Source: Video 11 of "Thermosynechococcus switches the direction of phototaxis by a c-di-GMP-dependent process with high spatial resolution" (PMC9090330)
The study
The authors film single cells of this rod-shaped, heat-loving cyanobacterium on glass at 45°C while shining light of chosen colours from the side, and test how light, photoreceptors and type IV pili (surface filaments that extend and retract) relate to cell movement.

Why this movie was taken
It is part of a test of mutants in components of the pilus machinery. All cells are ΔpilB, with the gene for the pilus motor protein PilB disrupted. Single panel, greyscale transmitted-light view with a ×10 objective; no fluorescent marker. Cells are seen with weak near-infrared light (about 850 nm), and the lateral stimulus is filtered out of the image. Lateral green light (530 nm LED; 70 µmol m−2 s−1 given for this experiment) comes from the right, switched on at time 0; the label "Green ON" refers to it. The printed clock (read as min:s) runs from -01:00 to 08:56, about 4 s per frame. Field 750 × 563 µm, about 1.2 µm per pixel; no scale bar.

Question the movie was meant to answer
How, if at all, do ΔpilB cells move before and during lateral green light?

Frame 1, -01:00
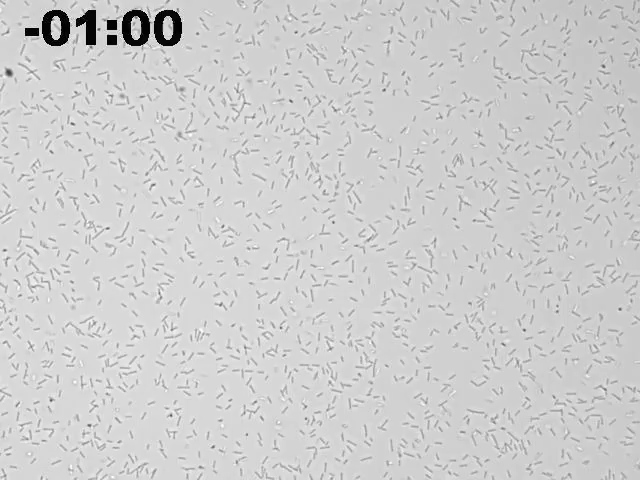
Each rod here is a single cell of *Thermosynechococcus vulcanus*, a photosynthetic bacterium that, in the wild type, crawls on surfaces with type IV pili. In this and related bacteria, the ATPase PilB powers assembly of pilin subunits into a filament that extends from the cell and sticks to the surface. A retraction motor, typically PilT, then disassembles the filament and pulls the cell forward. To move toward or away from light, a cell must also sense where the light comes from and bias which pili are active. These cells lack PilB, so they should make few or no working pili, while photoreceptors and photosynthesis are probably largely intact. The lateral green light therefore asks whether any movement, directed or random, survives without the extension motor.

One minute before that light, most cells lie scattered over the glass, mostly singly, with some touching end to end or crossing in small groups. A few are still bright and blurred, so they are probably out of focus above the glass, and some short dark spots may be cells tipped on end. Their long axes point every way, with no obvious common alignment and no buildup on the side the light will come from. Rods are typically about 8 µm long; longer ones may be dividing cells or end-to-end chains. One frame cannot show whether cells are moving or firmly attached; this arrangement is the baseline for judging both.

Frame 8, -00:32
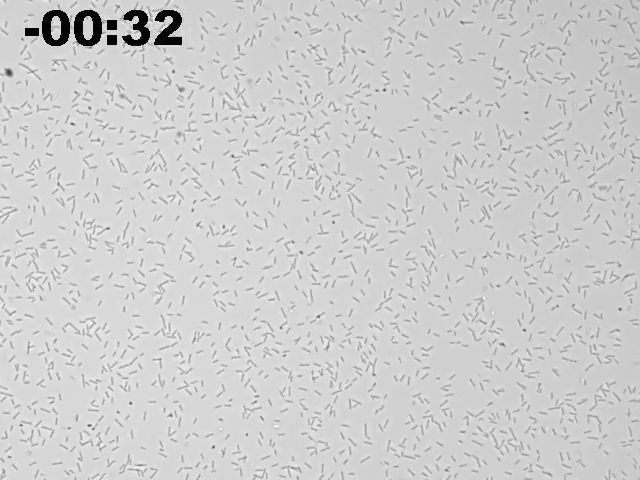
The ΔpilB cells are not crawling before the light, but most are not firmly held either: they shift and turn in place without getting far. Over 28 s a typical rod ends only about 2.5 µm, under a third of its length, from where it began, while its axis turns by some 25°, and neighbours share no direction. Only about one cell in twelve is essentially still; the crossed group near the large dark particle also keeps its place. Small dark dots come and go among the rods and are probably cells briefly tipped on end. Most of the bright, blurred cells at the start are no longer evident and somewhat more rods are now in focus, which suggests that late arrivals settled onto the glass.

This pattern fits Brownian motion of cells resting loosely on the surface. Without PilB, they probably lack the extended pili that would pull them along and may also help anchor them. Weak residual pilus activity cannot be excluded, but sustained runs are not evident.

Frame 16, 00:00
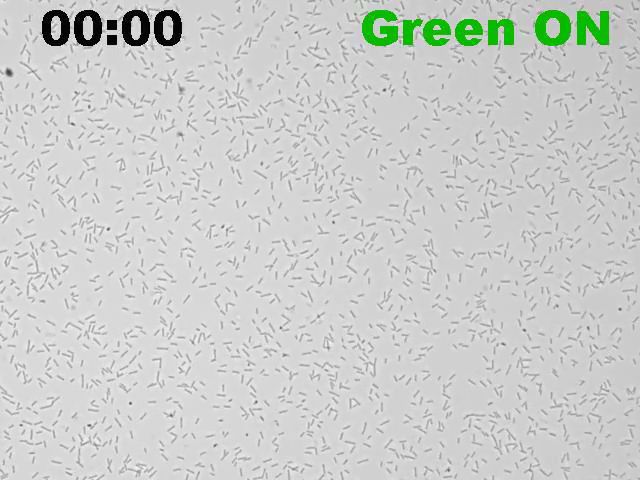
The ΔpilB cells reach light-on still jostling in place, so the dark baseline is random wobble without crawling. Over these 32 s many rods swing to new angles while moving only a couple of micrometres, and neighbours shift in unrelated directions. The crossed group and a small triangle of rods low in the field hold their arrangement, and the thinly populated patches neither fill nor drift, which argues against both migration and bulk flow. The wobble is already weakening slightly, as if cells were still settling and beginning to stick, and this matters because the lamp is not yet the cause of anything.

Turning a lot while travelling little is what thermal motion should do to a rod this size in warm liquid near glass. In other bacteria, type IV pilus retraction can move cells at around a micrometre per second, enough to carry them several cell lengths in this time. The steady groups are probably stuck to the glass by something other than newly extended pili.

Green light begins only with this frame, so its lack of visible effect says nothing yet about phototaxis.

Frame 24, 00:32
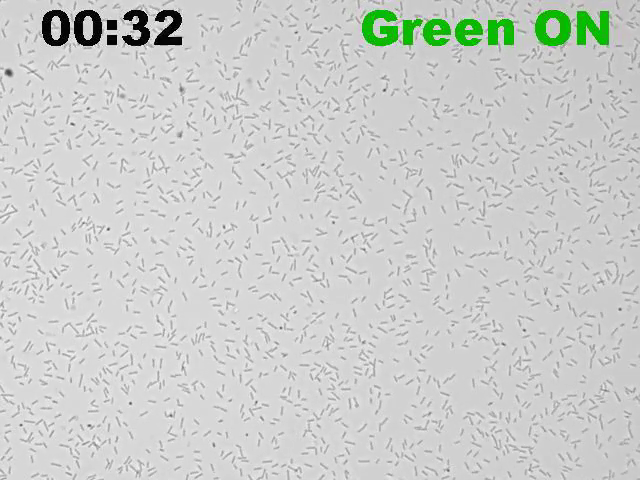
The ΔpilB cells show no visible response to their first 32 s of lateral green light; the random jostling of the dark period continues and goes on quieting at about the pace it had before. From one 4 s frame to the next a typical rod shifts by under 1 µm, a small fraction of its length, and turns by less than 10°, and these steps do not add up to runs toward or away from the lamp. About one cell in eight is now essentially still, against one in twelve half a minute into the movie, with no jump when the light came on. Long axes still point every way, and the sparse patches have neither filled nor moved.

Light sensing, if intact as expected, can only bias movement that the pilus machinery produces. With PilB missing, a signal that chooses where pili act would have few or no filaments to use, so cells should stay passive whatever they detect. The movie does not report the signal itself, so failed sensing would look the same here. Half a minute is also too short to exclude a slow response.

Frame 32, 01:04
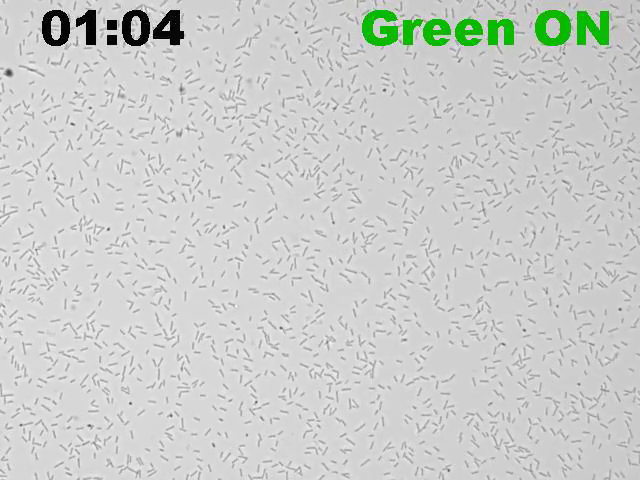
After a full minute of green light, the ΔpilB cells still only jostle in place, with no visible bias toward or away from the lamp. Over half a minute rods swing by about 20° and typically end some 2 µm from where they were, neighbours go different ways, and the sparse patches remain open. Random displacement grows only with the square root of time, whereas a run at about 1 µm/s would now span about eight cell lengths. The longer exposure therefore strengthens the case for passive motion without PilB-built pili.

The crossed group by the large particle, a long chain of about 30 µm with a short rod lying across it, now looks almost like one line. The two have apparently swung into register while staying at the same site, so they were not rigidly fixed and are probably held loosely. Several dark dots keep their positions across this interval, so not all are briefly tipped cells; some are probably debris or cells stuck on end.

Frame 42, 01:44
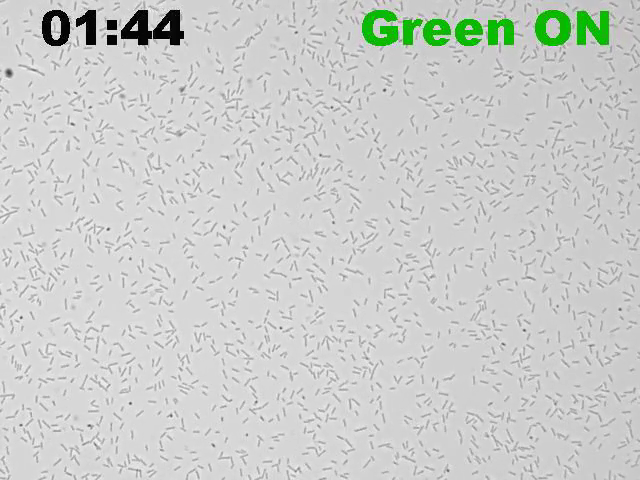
The ΔpilB cells still show no phototaxis after 1 min 44 s of green light: rods go on swinging and shifting by a few micrometres at most, each unrelated to its neighbours, and the sparse patches stay open. A rough estimate for rods of this size near glass at 45°C is that thermal motion alone would give a few micrometres of displacement and tens of degrees of rotation in 40 s, so what is seen needs no motor.

One cell near the edge of the field farthest from the lamp changes posture: a short rod shrinks to a dark round dot at the same spot between about 01:28 and 01:36 and stays a dot. It has probably tipped up to stand on one pole, which a loosely held cell could do passively. Most other dark dots hold their sites.

The cells do not gather into clumps. In *T. vulcanus*, photoreceptors set the level of the messenger c-di-GMP; blue light triggers aggregation, teal-green represses it, and aggregation needs a cellulose synthase (PMC5871770). Any such signalling here would be invisible, and green light alone would not be expected to drive clumping.

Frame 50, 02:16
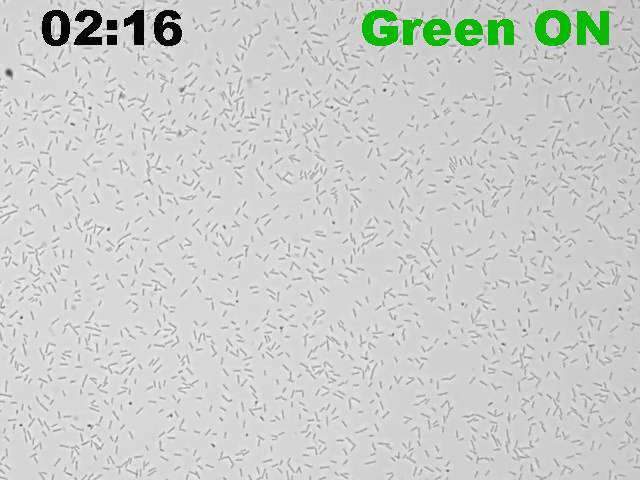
The ΔpilB cells remain passive after more than two minutes of green light. Rods turn and shift by a few micrometres in unrelated directions, with no net advance toward or away from the lamp. The large particle and several dark dots stay at their sites beside these shifting rods, so the motion belongs to individual cells and is not drift of the whole field.

One dark dot among the rods disappears, and another appears for only a few seconds. Both are probably loosely held cells tipping onto or off their ends. Wild-type cells of some bacteria stand upright using polar pili, but so brief and scattered an event is readily explained by thermal motion.

The jostling is weaker than in the dark: about one cell in five is now essentially still, against fewer than one in ten before the light. Light could raise motility by boosting the energy supply as well as by steering it, and neither effect is evident. The quieting began before the lamp came on and continues smoothly, so it is more likely gradual sticking to the glass than a response to green. That fits a block at filament assembly, though the movie cannot show pili directly.

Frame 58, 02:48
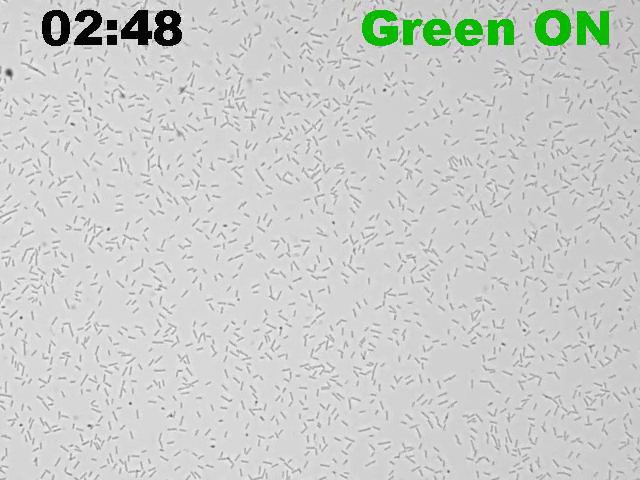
The ΔpilB cells still do not crawl, and nearly three minutes of lateral green light have produced no visible directed movement. Most rods keep turning and shifting by a micrometre or two in unrelated directions, the chain with its overlapping short rod and several dark dots hold their sites, and the sparse patches stay open.

Small local arrangements form and loosen without any shared heading. One row of side-by-side rods near the middle of the upper field becomes jumbled over these 32 s, while a similar row nearer the lamp stays recognisable. Independent thermal motion, with some cells held more firmly than others, could explain both outcomes. A dark dot elsewhere in the upper field is lost within about 12 s, probably a cell tipping down or leaving focus.

The retraction motor PilT is probably still present, but without PilB-assembled filaments it would have little to pull on.

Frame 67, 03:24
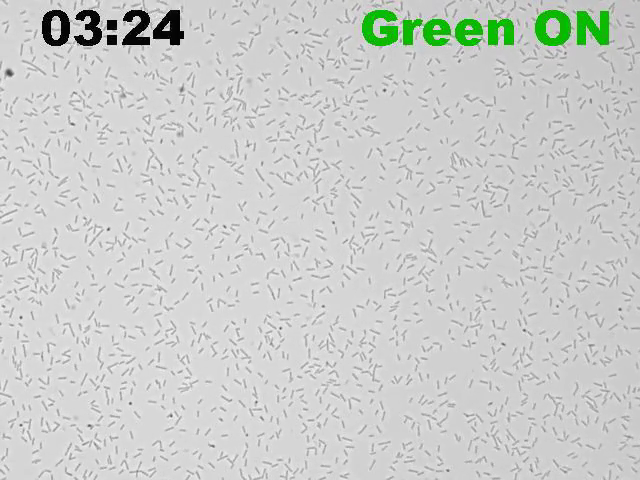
The ΔpilB cells are still moving passively after 3 min 24 s of green light, with no net travel toward or away from the lamp. Rods turn and shift by only a micrometre or two, while several dark dots keep their sites.

Cell contacts form and loosen over tens of seconds. The crossing by the large particle comes undone: the short rod slides out from over the long chain from about 02:56 and by 03:12 lies beside it. These two were therefore not fixed to each other, only near each other and slow. A few rods below the blurred specks in the upper left come together early in the interval into an A-shaped group, which is still recognisable about half a minute later. The side-by-side row nearer the lamp now splays a little into a fan. Weak surface stickiness or chance crowding could explain such contacts, and neither needs pili to pull cells together.

In *Synechocystis*, a related pilus-driven system, most motile cells turn toward a new light within about a minute (PMC4758948). A merely delayed response is therefore becoming less likely here, though not excluded.

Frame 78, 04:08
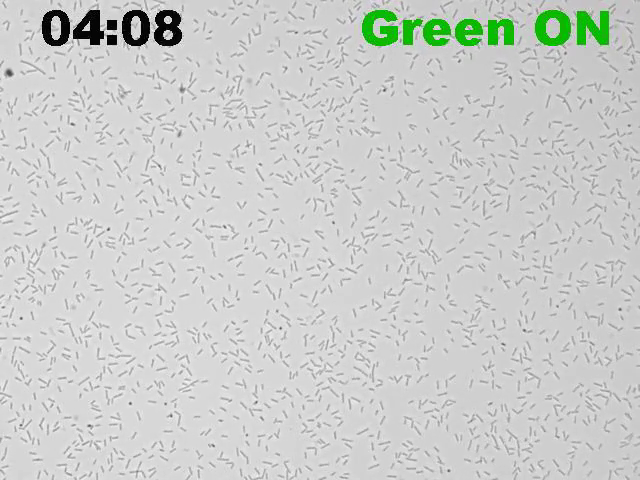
The ΔpilB cells continue to jostle passively past four minutes of green light, with no visible net travel toward or away from the lamp. About one cell in four is now essentially still, while free rods turn and shift between successive views. The A-shaped group and several dark dots keep their sites, and near the large particle the short rod stays beside the long chain it once crossed. The A-shaped group changes somewhat in form but does not disperse, so its contact has lasted longer than chance crowding alone would readily explain. Some of these cells are probably stuck weakly to the glass or to each other, without needing PilB-built pili.

One blurred speck in the upper left becomes darker and more compact at the same place by about 03:48. It did the same around the time of light-on and then blurred again, so it is an attached object rocking in and out of focus and not a newly settled cell; it may be debris.

Pilus anchoring may also help a wild-type cell hold a heading. Here free rods keep losing theirs to rotation, so even an intact light-direction signal would probably have little stable orientation to act on.

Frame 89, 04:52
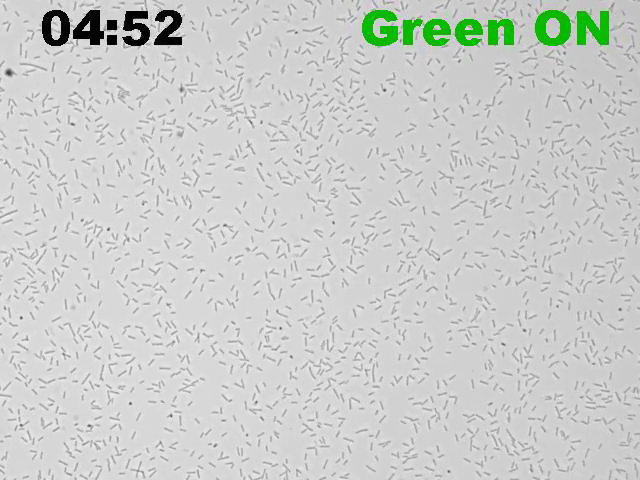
The ΔpilB cells show no sign of directed movement after nearly five minutes of green light, and small cell groupings keep loosening and re-forming with no net travel. An inverted-V pair just below the A-shaped group comes apart by about 04:36, and its two rods then stay near each other, turning without heading off. The A-shaped group itself opens at its apex over the following seconds, though its long rods stay at their sites, so that contact was lasting but not permanent. The row nearer the lamp, which had splayed into a fan, looks more nearly parallel again. Such reversals suit weakly held cells that fluctuate around their sites better than cells being pulled steadily by filaments.

A dark dot appears among rods below the A-shaped group by about 04:32 and remains, probably a cell tipped on end that stayed up longer than the brief ones.

Some other cyanobacteria swim or glide by means thought not to depend on pilus retraction. Nothing here suggests that *T. vulcanus* has such a backup system that takes over under these conditions.

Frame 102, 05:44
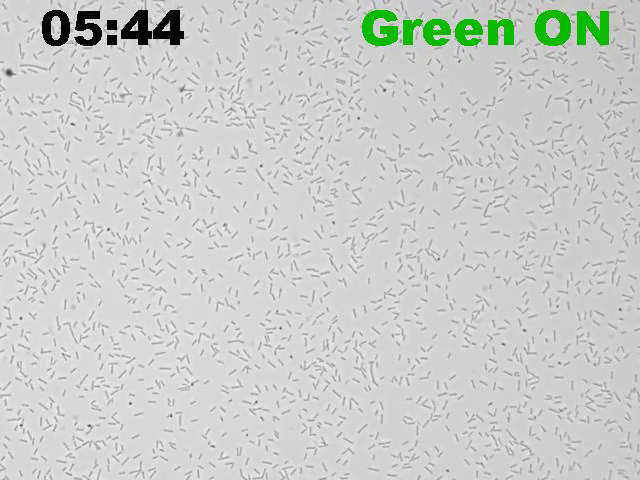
The ΔpilB cells remain passive: nearly six minutes of lateral green light have not produced travel toward or away from the lamp. Free rods keep turning and shifting by a micrometre or two, while the large particle and several dark dots stay put.

Local order appears and shifts in different places. Left of centre, jumbled rods beside a persistent dark dot settle into a short zigzag row by about 05:28 that is still there at the end. The row nearer the lamp stays recognisable, its rods leaning more or less together from one view to the next. Rods that keep their places while rocking suit thermal motion about weak contacts, not a field-wide response to light.

In the same study's wild-type movie under lateral green light, cells do travel toward the lamp and crowd together, so this kind of recording can reveal the response. The movie alone still cannot prove that losing PilB is the cause. Generally unhealthy cells, or an effect of the disruption on neighbouring genes, could also leave rods passive; restoration of pilB would separate these possibilities.

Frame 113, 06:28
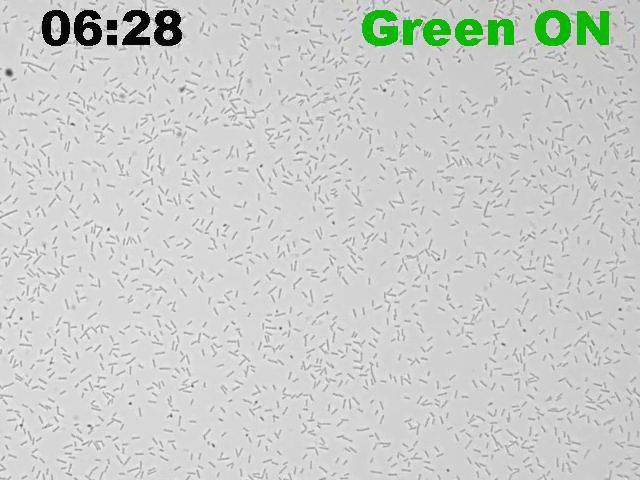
The ΔpilB cells remain passive after almost six and a half minutes of lateral green light, turning and shifting locally without net travel toward or away from the lamp. The zigzag row beside its persistent dark dot opens into a short set of more nearly parallel rods at the same site, so these cells rotate far more than they travel. The long chain by the large particle and the short rod that once lay across it also remain side by side. Other dark dots appear among the rods for only a few seconds, probably cells briefly tipping on end.

The elapsed time now makes a population-level test possible. Cells crawling steadily one way at about 1 µm/s since light-on would have covered nearly 400 µm, about half the field. Instead, the average drift of tracked cells along the light axis since light-on is under 1 µm in total, and no depletion or accumulation is evident on either side. This argues against sustained phototaxis in either direction and against a slow common drift, though not against a few rare movers.

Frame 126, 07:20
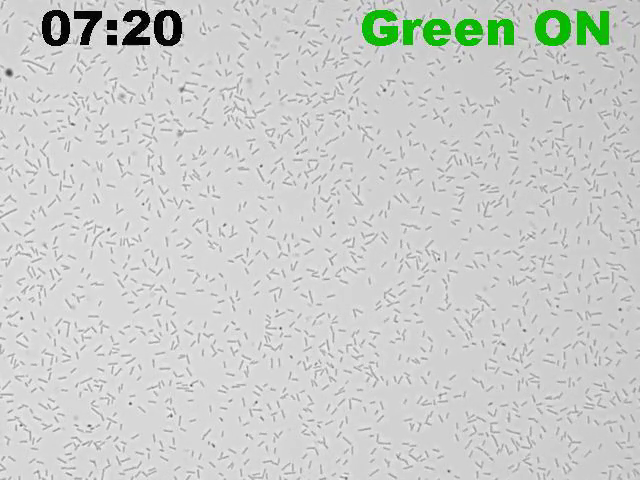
The ΔpilB cells still only jostle in place after 7 min 20 s of green light, with no net travel toward or away from the lamp and no new imbalance across the field.

The short row beside its persistent dark dot now argues for loose tethering at some sites. Its rods lean one way, then the other, and briefly zigzag again near 07:12, yet the row remains recognisable at the same site. By a rough estimate, freely diffusing rods would have wandered by more than their few-micrometre spacing since the row formed almost two minutes ago. These cells are therefore probably held weakly, perhaps at one point, while thermal motion rocks them. Such adhesion evidently does not pull them anywhere, and it may come from the cell envelope or secreted polysaccharide.

In related *Synechocystis*, loss of PilB1 abolishes both pili and motility, which fits the lack of crawling here, although this movie does not show pili.

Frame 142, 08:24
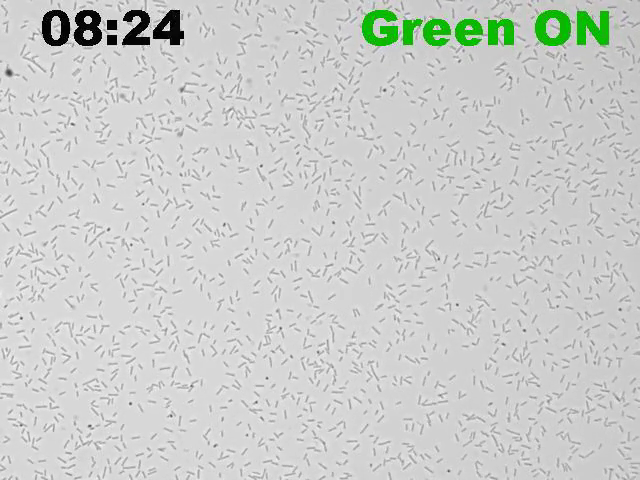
The ΔpilB cells remain passive after almost eight and a half minutes of green light, rocking and shifting locally with no net travel toward or away from the lamp and no thinning on either side. Nearly a third of the tracked cells are now essentially still over half a minute.

The new detail is at the short row beside its persistent dark dot. A second dark dot appears at the end of the row by 07:28 and stays there through 08:24, while the row itself becomes harder to recognise. The new dot is probably one of the rods tipped on end, and nearly a minute upright is too long for a freely tumbling cell. That suggests a cell held by one pole, which supports weak single-point tethering at this site. Another dot, right of centre, appears by about 07:50 and also persists.

If these are upright cells, standing on end does not require PilB, though residual pili cannot be ruled out as the tether. Either way, attachment without repeated extension and retraction gives no crawling.

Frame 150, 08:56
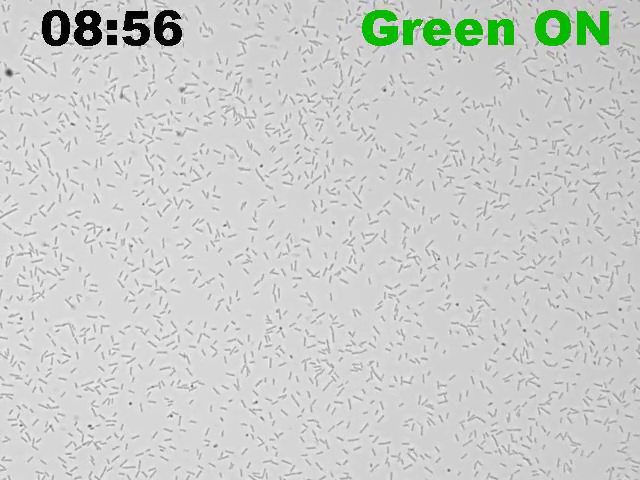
The ΔpilB cells end the movie still jostling passively, with no visible phototaxis toward or away from the green light, but much quieter than they began. Over the last 28 s a typical rod moves about 1.2 µm, half of the early value, and about one tracked cell in three is essentially still, four times the share at the start. The most mobile cells shake almost as hard as before. The glass is therefore probably capturing cells one by one, whereas cooling or thickening of the medium should have slowed all of them. This began before the lamp and showed no step when it came on. Axes still point every way, and neither side of the field gains or loses cells. Several dark dots hold their sites, but one below the centre is gone, probably a cell that tipped down.

A steady crawl at about 1 µm/s since light-on would by now have covered about 540 µm. The cells that could be followed for most of the movie ended typically 6 µm from their start, in random directions, and their average drift along the light axis is under 1 µm.

The simplest reading is that without PilB, cells assemble too few filaments for retraction to pull on, so any light signal has nothing to steer. Wild-type cells in the same study do move toward green light, but pili and light sensing were not imaged here, so complemented cells are needed to pin this on PilB.

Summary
Wild-type *T. vulcanus* crawls by extending and retracting type IV pili. PilB powers filament assembly, retraction (typically by PilT) pulls the cell, and light sensing biases which pili work. These ΔpilB cells should have few or no filaments to retract.

From -01:00 to 00:00, in the dark baseline, rods turned by tens of degrees and shifted by only 2 to 3 µm in half a minute, under a third of a cell length, without runs or a shared direction. Blurred bright cells present at the start had mostly gone by -00:32, probably having settled onto the glass. Lateral green light from 00:00 to 08:56 brought no step and no direction: axes stayed mixed, and neither side gained or lost cells. One slow change ran through the whole movie. Jostling faded, so that essentially still cells rose from about 8% to 32% of those tracked. It began before the light and hardly touched the most mobile cells, so cells were probably sticking to the glass one by one. Small groups formed, rocked and loosened in place. Thermal motion of loosely held rods, with more and more caught, explains this without a motor. The simplest reading is that any light signal had almost no pilus activity to steer, though neither pili nor signalling was imaged.

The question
ΔpilB cells jostle in place before the light and do the same, more and more weakly, during it, with no crawling or phototaxis toward or away from the lamp. The movie answers this clearly for sustained movement and for common slow drift. Steady travel at 1 µm/s since light-on would have covered about 540 µm. The average drift along the light axis was under 1 µm, and cells followed for most of the movie ended typically 6 µm from their start, in random directions. In the same study's wild-type movie under lateral green light, the same measurements pick out clear movement toward the lamp. A few rare movers cannot be excluded. Why the cells fail is not shown: complemented cells are needed to attribute it to PilB, and lost sensing would look identical.

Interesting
1. Cells become still over time without PilB. The share that neither moves nor turns for half a minute roughly quadruples, smoothly across light-on. This could mean adhesion through the envelope, polysaccharide or residual pili. Sure of the trend, unsure of the cause; a no-light control would test whether green light contributes. Compare mutants lacking the major pilin or the cellulose synthase that *T. vulcanus* needs for aggregation (PMC5871770).

2. Some cells appear to stand up and stay up. Near the edge farthest from the lamp, a flat rod shrinks to a dark dot between 01:28 and 01:36 and remains a dot to 08:56; two others appear by about 07:28 and 07:50. Standing would then not require PilB. Moderately sure for the first, where the rod is seen beforehand, less so for the rest. Use higher magnification with chlorophyll fluorescence, and count dots over time with and without light.

3. Free rods keep losing their orientation. Pili may therefore also stabilise heading in wild type, helping a cell act on light direction. Speculative. Measure rotational diffusion in wild-type, ΔpilB and retraction-motor mutants.

